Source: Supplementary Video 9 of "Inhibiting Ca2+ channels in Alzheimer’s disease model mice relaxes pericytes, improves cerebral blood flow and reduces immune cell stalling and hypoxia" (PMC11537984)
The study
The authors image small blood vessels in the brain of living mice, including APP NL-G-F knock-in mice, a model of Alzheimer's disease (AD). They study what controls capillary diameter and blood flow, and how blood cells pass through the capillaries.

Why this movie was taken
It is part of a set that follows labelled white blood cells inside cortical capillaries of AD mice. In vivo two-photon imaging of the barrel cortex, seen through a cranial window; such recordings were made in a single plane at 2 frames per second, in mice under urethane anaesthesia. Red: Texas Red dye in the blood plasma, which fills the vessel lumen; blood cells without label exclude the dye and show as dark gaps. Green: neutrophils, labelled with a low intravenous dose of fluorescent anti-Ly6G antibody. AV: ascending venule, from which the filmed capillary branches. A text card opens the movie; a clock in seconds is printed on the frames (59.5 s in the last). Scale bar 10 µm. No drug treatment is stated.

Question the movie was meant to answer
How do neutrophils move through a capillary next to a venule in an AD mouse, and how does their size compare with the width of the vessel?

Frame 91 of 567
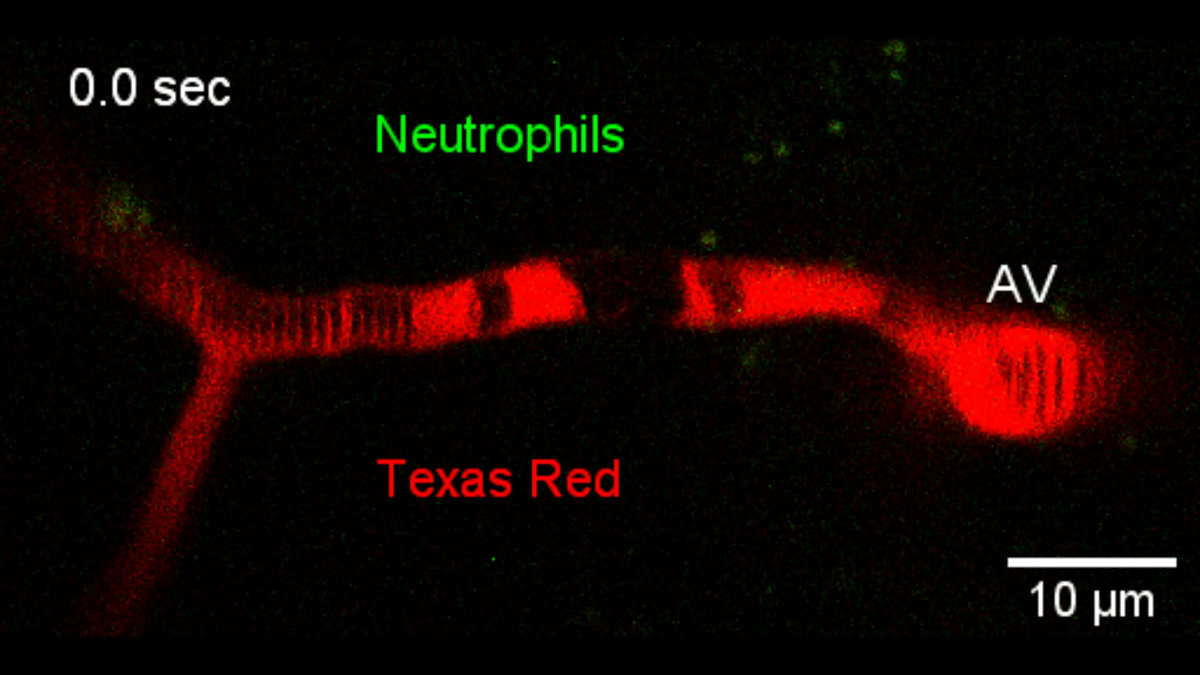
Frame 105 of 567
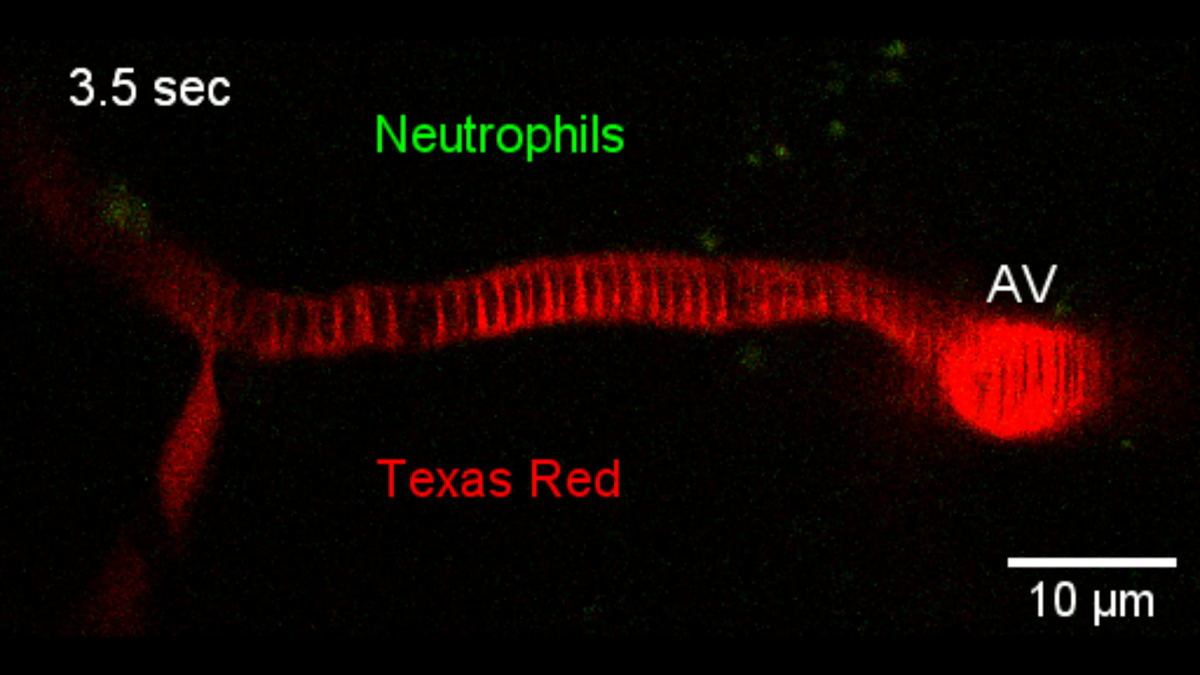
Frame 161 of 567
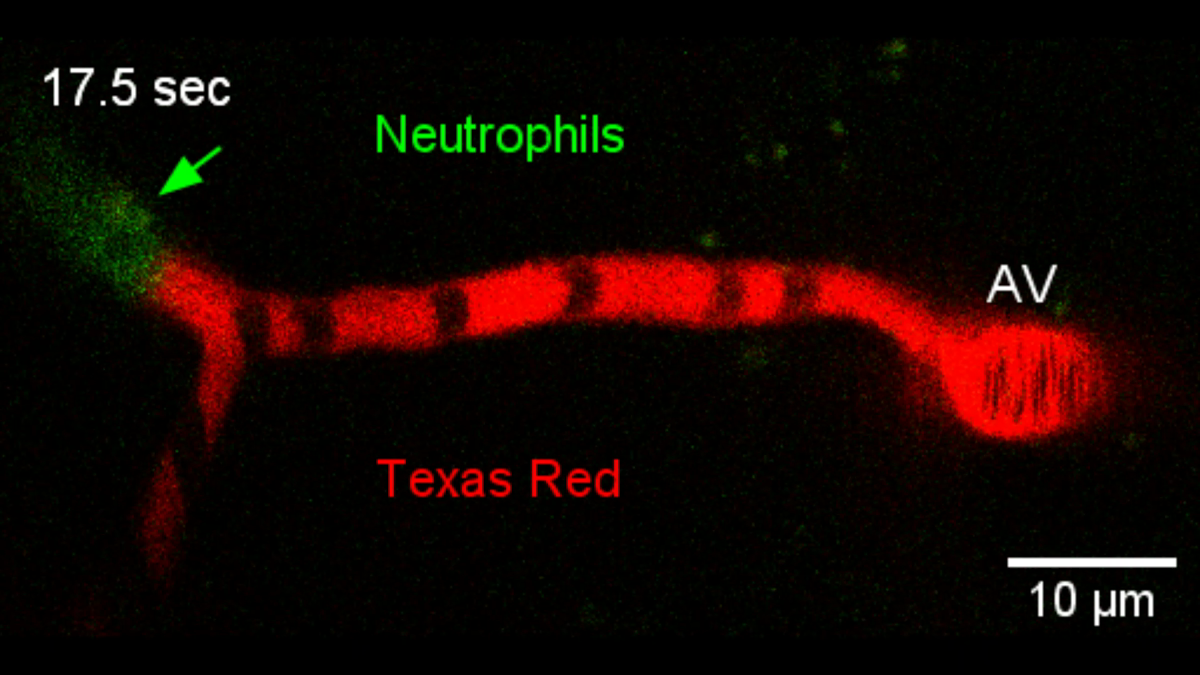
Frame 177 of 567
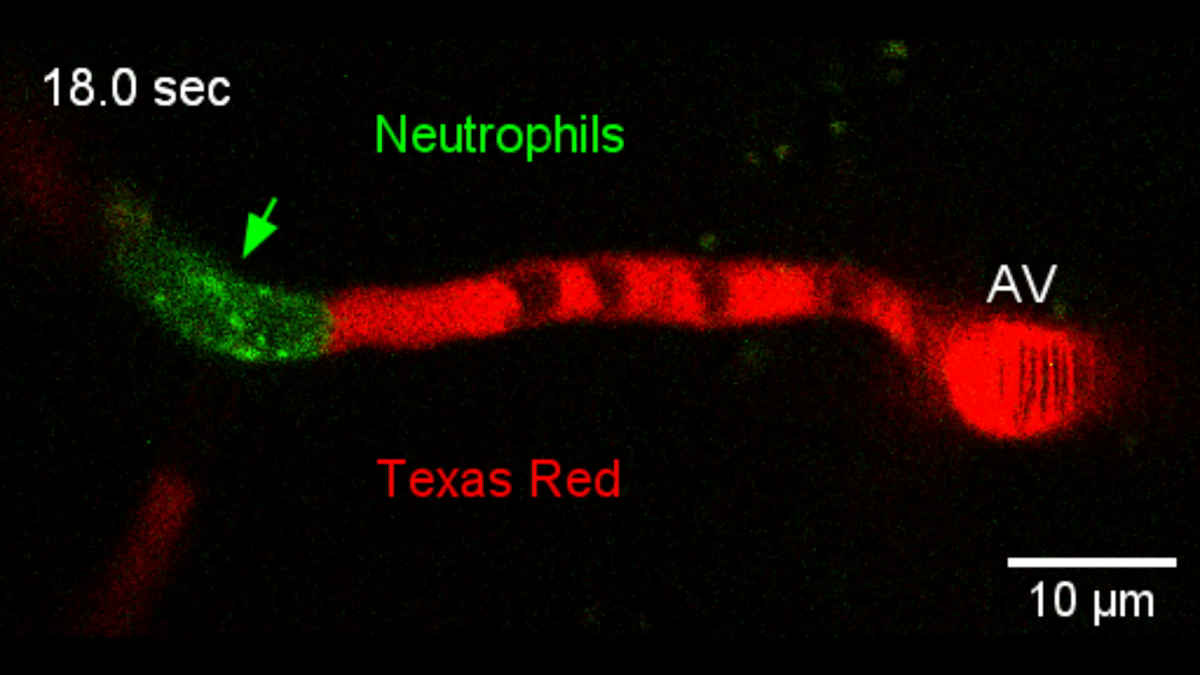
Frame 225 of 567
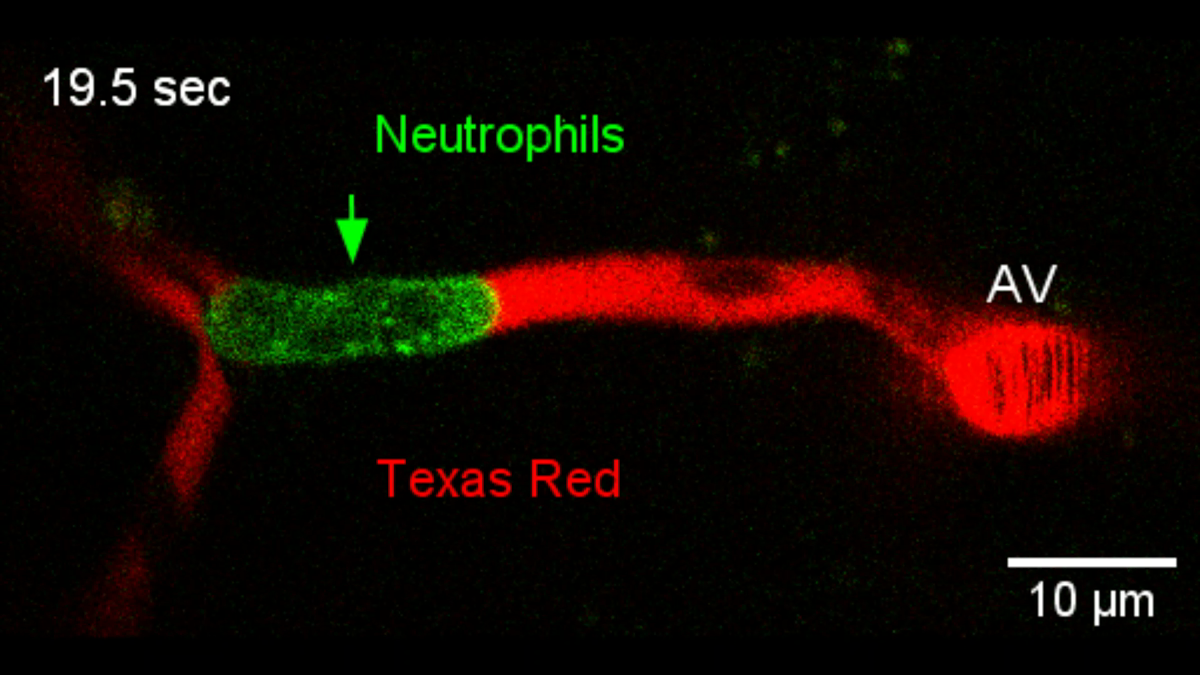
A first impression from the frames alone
Ly6G-negative plugs leave the same flow signature as neutrophils. Seen: three times a gap 4.5–6 µm long spans the lumen with flat edges, darker than the single red-cell gaps, with long plasma stretches downstream. At 0.0 and 42.5 s dense or fine bars lie behind it. Labelled neutrophils show a similar order: plasma ahead, a full-width body, then a cell train. Inference: these may be other white cells, unlabelled neutrophils missed by the low antibody dose, or packed red cells. They are about as frequent here as the labelled cells (three each in 60 s), so Ly6G alone could miss about half of the brief plugs. If the plug moves against the scan, its real length exceeds the apparent one.

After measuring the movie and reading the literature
Unlabelled cells may also briefly slow a capillary
In one brain capillary of one Alzheimer's-model mouse, six unlabelled plasma-excluding bodies (five clear, one ambiguous) passed in a minute alongside three labelled neutrophils, each with a brief slowing of flow; they are probably other white blood cells, but no marker in the movie tests this.

What cannot be tested comes first. Nothing in this movie marks lymphocytes, monocytes or red cells, and each dark plug is caught in one image, so its identity, true length and speed are inferred.

White blood cells are bigger and stiffer than red cells and can act as moving corks in a capillary. Here one kind, neutrophils, is green, and the paper's plot of the recording shades three green passages. Are there other corks?

The first reader's three dark gaps are real. Each spans the lumen, is 4.4-6.4 um long as imaged, and keeps only 1-4% of plasma brightness, as labelled neutrophils do (3-4%); most single red-cell gaps keep 17-39%. There is no bright rim along the wall, unlike red cells. Green is at background in all plugs, while three of three neutrophils are over tenfold brighter. I found three more, at frames 131, 555 and 556, the last ambiguous. The total is six dark plugs, five clear, to three neutrophils.

Flow fits. Fine bars mark fast red cells; long plasma stretches mark slow flow. All 20 images with a plasma run over 4 um belong to an epoch with a neutrophil or a dark plug. Five of six dark plugs have slow flow ahead and fast bars behind; the sixth is in the last image, with flow still slow. The slow phases last roughly a third of a second, if the scan runs against the flow (inference). The fine bars behind have near-normal spacing, so they show recovered flow and not a packed train; that part of the claimed signature fails.

Some measurements go against a neat rule. Frame 561 has a fairly dark gap in fast flow, dense gaps elsewhere reach 11-16%, and frame 383 shows a 5.6 um plasma run without a plug by another threshold. Frames 131, 555 and 556 overlap this range more than the first three do. Video 7 gave no repeat; Video 6 only a weak parallel by eye.

Blood counts in the paper give about one neutrophil in eight leukocytes, so other white cells are the simplest reading, about 70%; red-cell stacks about 18%. That the plug causes the slowing is untested.

The authors already say neutrophils and monocytes explain about half of blocks and leave the rest possibly to red cells. Nearest outside work opened, PMC10495839, asks what makes short stalls and suggests rhodamine 6G. What is left is a count in one vessel. Three key papers could not be opened. 'Half of brief plugs missed' is not an estimate from nine bodies.

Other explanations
1. Tight red-cell stacks, about 18%. For: 2-3 red cells would give the length; ter119+ cells are found in fixed blocks; dense gaps in fast frames reach 0.085-0.16, overlapping the plugs at 131, 555 and 556. Against: residual 0.01-0.04 in the original three, no plasma seams or bright rims, clean ends. 
2. Neutrophils that missed the antibody, about 8%. For: low dose. Against: 3 of 3 labelled cells are over tenfold above background and 0 of 6 plugs is intermediate. 
3. Scan artefact, under 3% for the plugs; slow-axis compression alters apparent length but does not empty the lumen of dye. It does explain most of the fine bars behind, so that part of the claimed signature fails. 
4. Slowing from elsewhere with the plug coincidental, or plug as passenger: identity could still hold; causation is not tested. Association is 20 of 20 slow images by one threshold, with frame 383 as an exception by another.

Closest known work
Nearest opened: PMC11537984 (source, passages): same movie and tissue; reports neutrophil, monocyte and unlabelled blocks. Left as new: only the count of 6 sub-second dark plugs beside 3 neutrophils in its Video 9. 
PMC10495839 (opened, passages): fast detection of stalls, discusses short ones, suggests neutrophils drive longer stalls and rhodamine 6G to test it; no cell identity for short stalls in those passages. 
PMC12340613 (opened, passages): brief stalls and hypoxia; no cell typing found. 
PMC8754422 (review, opened, passages): stalls mostly due to leukocytes, neutrophils the main contributor. 
PMC8962364 (opened, passages): stalling after pericyte loss; no Ly6G or CD45 typing in the passages returned. 
PMC7763965 (abstract only): white cells read as visual gaps in nailfold capillaries. 
PMC6508667, PMC6501506, PMC8370003 could not be opened and are the likeliest places for a prior report. White cells slower than red cells, with plasma ahead, is textbook (established knowledge, not checked here).

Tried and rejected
Packed cell train behind each plug: bar period close to normal flow, not supported. Lumen narrowing with plugs: not reproduced consistently. Faint green in plugs: none in 6 of 6. A strict rule that dark gaps and slow flow always go together: broken by frames 561 and 383. Repeated or spliced frames: each image is shown about twice and about 16 times around neutrophils; 119 distinct images found against 120 expected; counts use distinct images. Plug speed and true length: not recoverable from one image each.

